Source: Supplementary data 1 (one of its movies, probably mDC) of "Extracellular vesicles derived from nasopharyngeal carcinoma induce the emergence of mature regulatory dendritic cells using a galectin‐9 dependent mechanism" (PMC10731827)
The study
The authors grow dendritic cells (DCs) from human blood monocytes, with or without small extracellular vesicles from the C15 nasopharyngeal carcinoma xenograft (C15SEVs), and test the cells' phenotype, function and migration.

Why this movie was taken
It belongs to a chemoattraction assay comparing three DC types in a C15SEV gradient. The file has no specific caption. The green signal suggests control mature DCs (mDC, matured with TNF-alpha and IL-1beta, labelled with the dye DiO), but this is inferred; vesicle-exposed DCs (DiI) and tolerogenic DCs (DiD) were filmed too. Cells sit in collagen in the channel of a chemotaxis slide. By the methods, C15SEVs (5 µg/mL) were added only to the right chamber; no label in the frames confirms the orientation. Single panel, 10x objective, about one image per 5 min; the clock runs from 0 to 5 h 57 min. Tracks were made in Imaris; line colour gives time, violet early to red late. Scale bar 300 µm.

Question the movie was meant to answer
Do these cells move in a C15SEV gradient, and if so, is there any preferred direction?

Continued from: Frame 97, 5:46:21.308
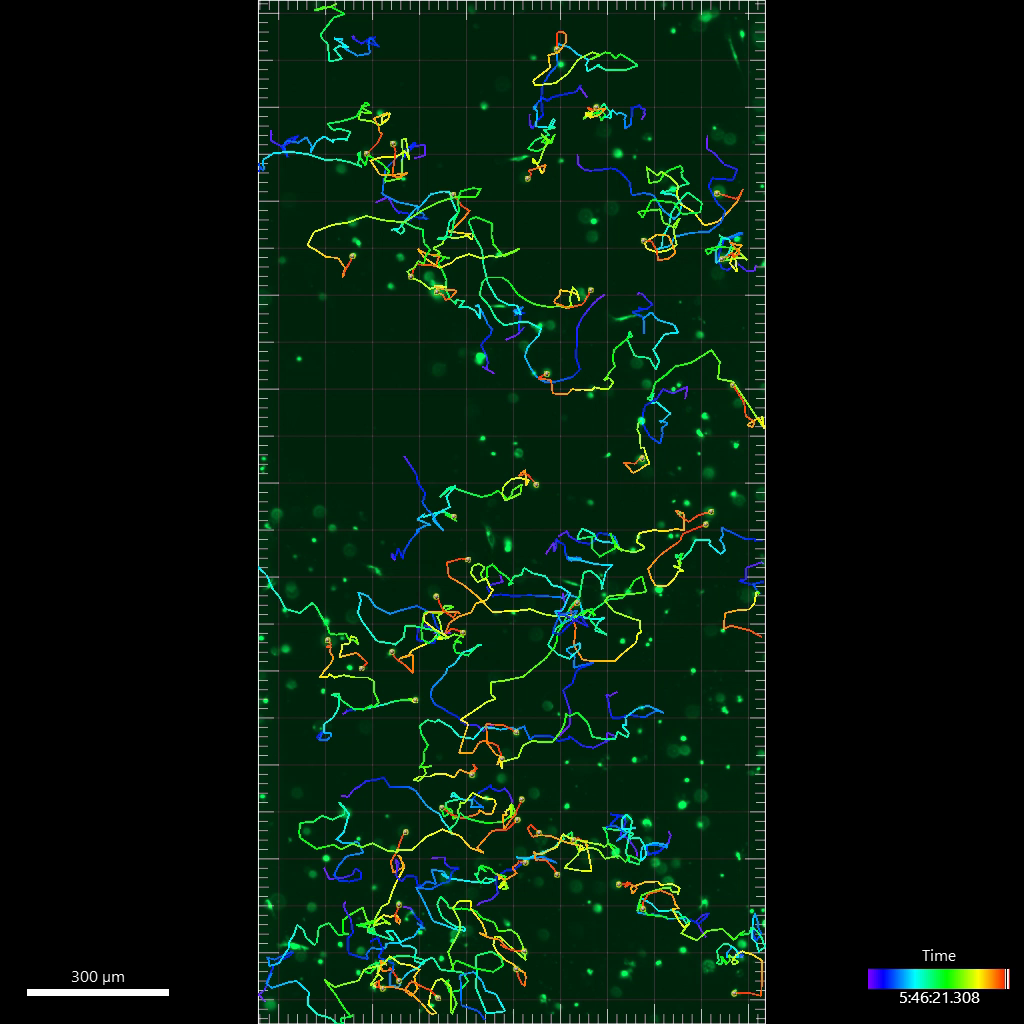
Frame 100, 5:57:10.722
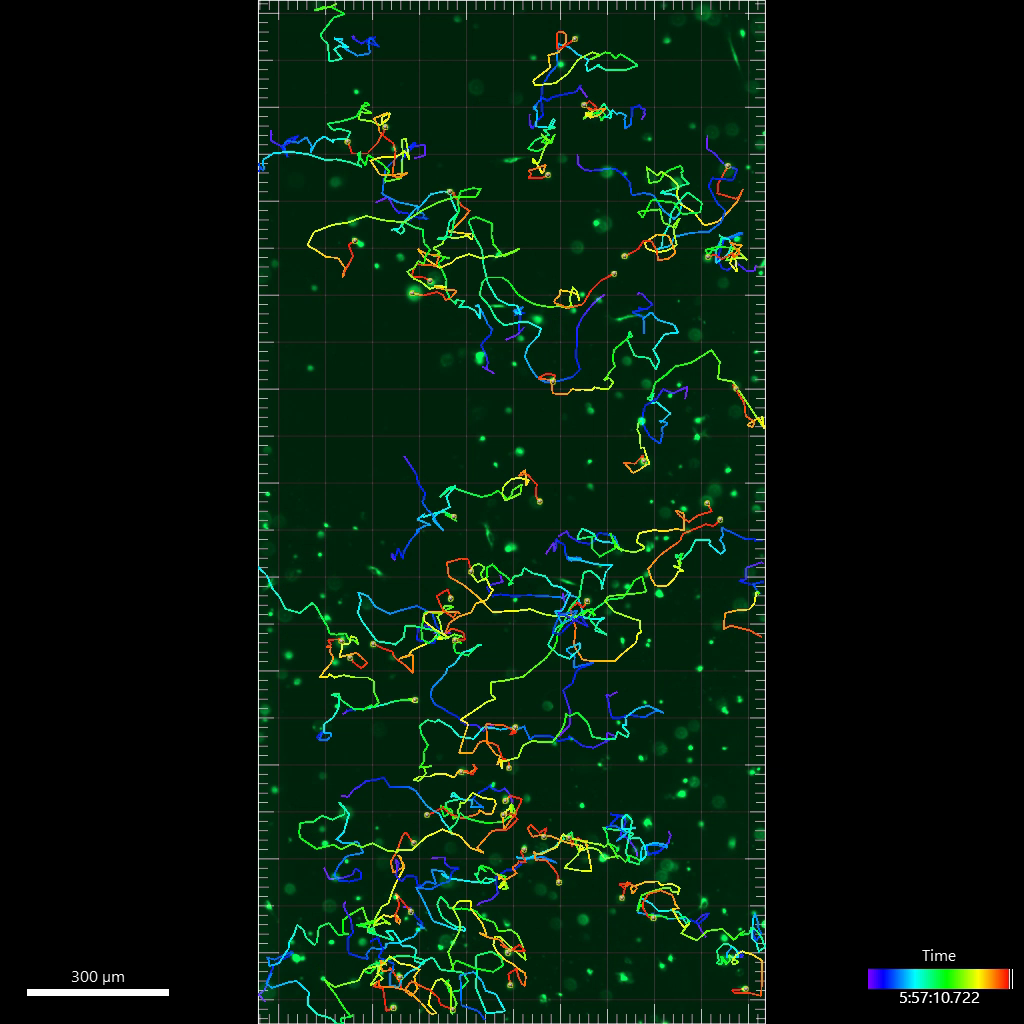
The dendritic cells end the recording still crawling, with no sign of agreeing on a direction. Over the last two image steps, about 14 minutes at one image per 7 minutes, one cell that had been circling breaks out about 60 µm toward the presumed vesicle chamber, roughly 4 µm/min. A second cell runs about 50 µm the opposite way, and they finish some 40 µm apart. Cells so close together should meet similar vesicle levels, if they share a depth, so their opposed headings fit internally generated polarity better than a common cue. Elsewhere, several cells move 35-50 µm away while others advance 30-40 µm. The large bright cell that has paused and moved on several times shifts about 40 µm away; the other large cell, in mid-channel, has never moved.

Over six hours, then, many of these cells migrate, but net progress toward the presumed chamber is only about 3% of the path crawled, no different from zero. Mature DCs may lack receptors for vesicle-borne signals, or the gradient may have been too shallow; this movie cannot separate these. Vesicle-stimulated random motility also remains possible without an unexposed control.

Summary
Dendritic cells, probably control mature DCs, crawl through collagen in what is likely an amoeboid way. From other work, actin advances the front, myosin II squeezes the rear, and receptors bias the front only when they can read a gradient. At 0:00 most cells are compact. By 0:50 many are moving, the fastest at about 3 µm/min, while rounded neighbours stay put, which argues against drift. Through 1:41 and 3:18 they alternate runs with reversals, loops and pauses; on average a tracked cell's heading is largely forgotten within about 20 minutes. One large cell advances early, hesitates as a neighbour reaches it at 1:41, and is displaced again by 2:28, 3:18 and 4:05, so pausing is reversible; another large mid-channel cell stays in place throughout. Between 4:05 and 4:55 some cells sustain runs of 150–200 µm in opposite directions. At 5:57 they are still moving, at an unchanged pace, and have not gathered near the presumed vesicle chamber. Internally maintained polarity, perhaps redirected by collagen pores, could explain this search, but neither actin nor the fibres are seen.

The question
Many cells move, but I see no consistent preferred direction. The movie answers the question partly: motility is clear, and summed over the displayed tracks, net progress toward the presumed source is about 3% of path length (95% interval −3 to +9%). Headings are mixed at 1:41, path retracing is evident at 3:18, opposed long runs appear at 4:55, and the tracks remain spread out at 5:57. Steps in the far half lean toward the source (about 14%) and steps in the near half lean away (about 8%). Such a drift toward mid-channel is expected when only cells that enter or stay in view are followed, although opposite responses in the two halves are not excluded. A bias of a few per cent could be missed, the gradient and its orientation are unconfirmed, only some cells are tracked, and some links look doubtful: by 4:55 one track has left a bright object that has not moved. Without a vesicle-free control, the movie cannot show whether vesicles alter random motility.

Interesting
1. Some cells switch between straight runs and local circling, which could mean polarity is unstable rather than that fast and slow subtypes exist. I am fairly confident of the switching, less so of the cause. Imaging an actin reporter much faster than the roughly 7 min between images here and fitting run and pause durations, with and without vesicles, would test it.

2. Some cells return along their own paths or enter those of others, most clearly at 3:18 and 4:05. Passages in the collagen may be easier to reuse, but crossings in projection could look the same. My confidence is low. Three-dimensional imaging with collagen reflection, compared with simulated random paths, would help.

3. A spindle-shaped cell stretches to about 130 µm by 1:41 with one end fixed, draws its free end in by 2:28, and is about 60 µm long at 3:18, possibly through adhesion at one end followed by contraction. The shape change is fairly clear, although tilting out of focus or a change in the visible cell is possible. Z-stacks, DC markers, and integrin or myosin II inhibition would separate these.

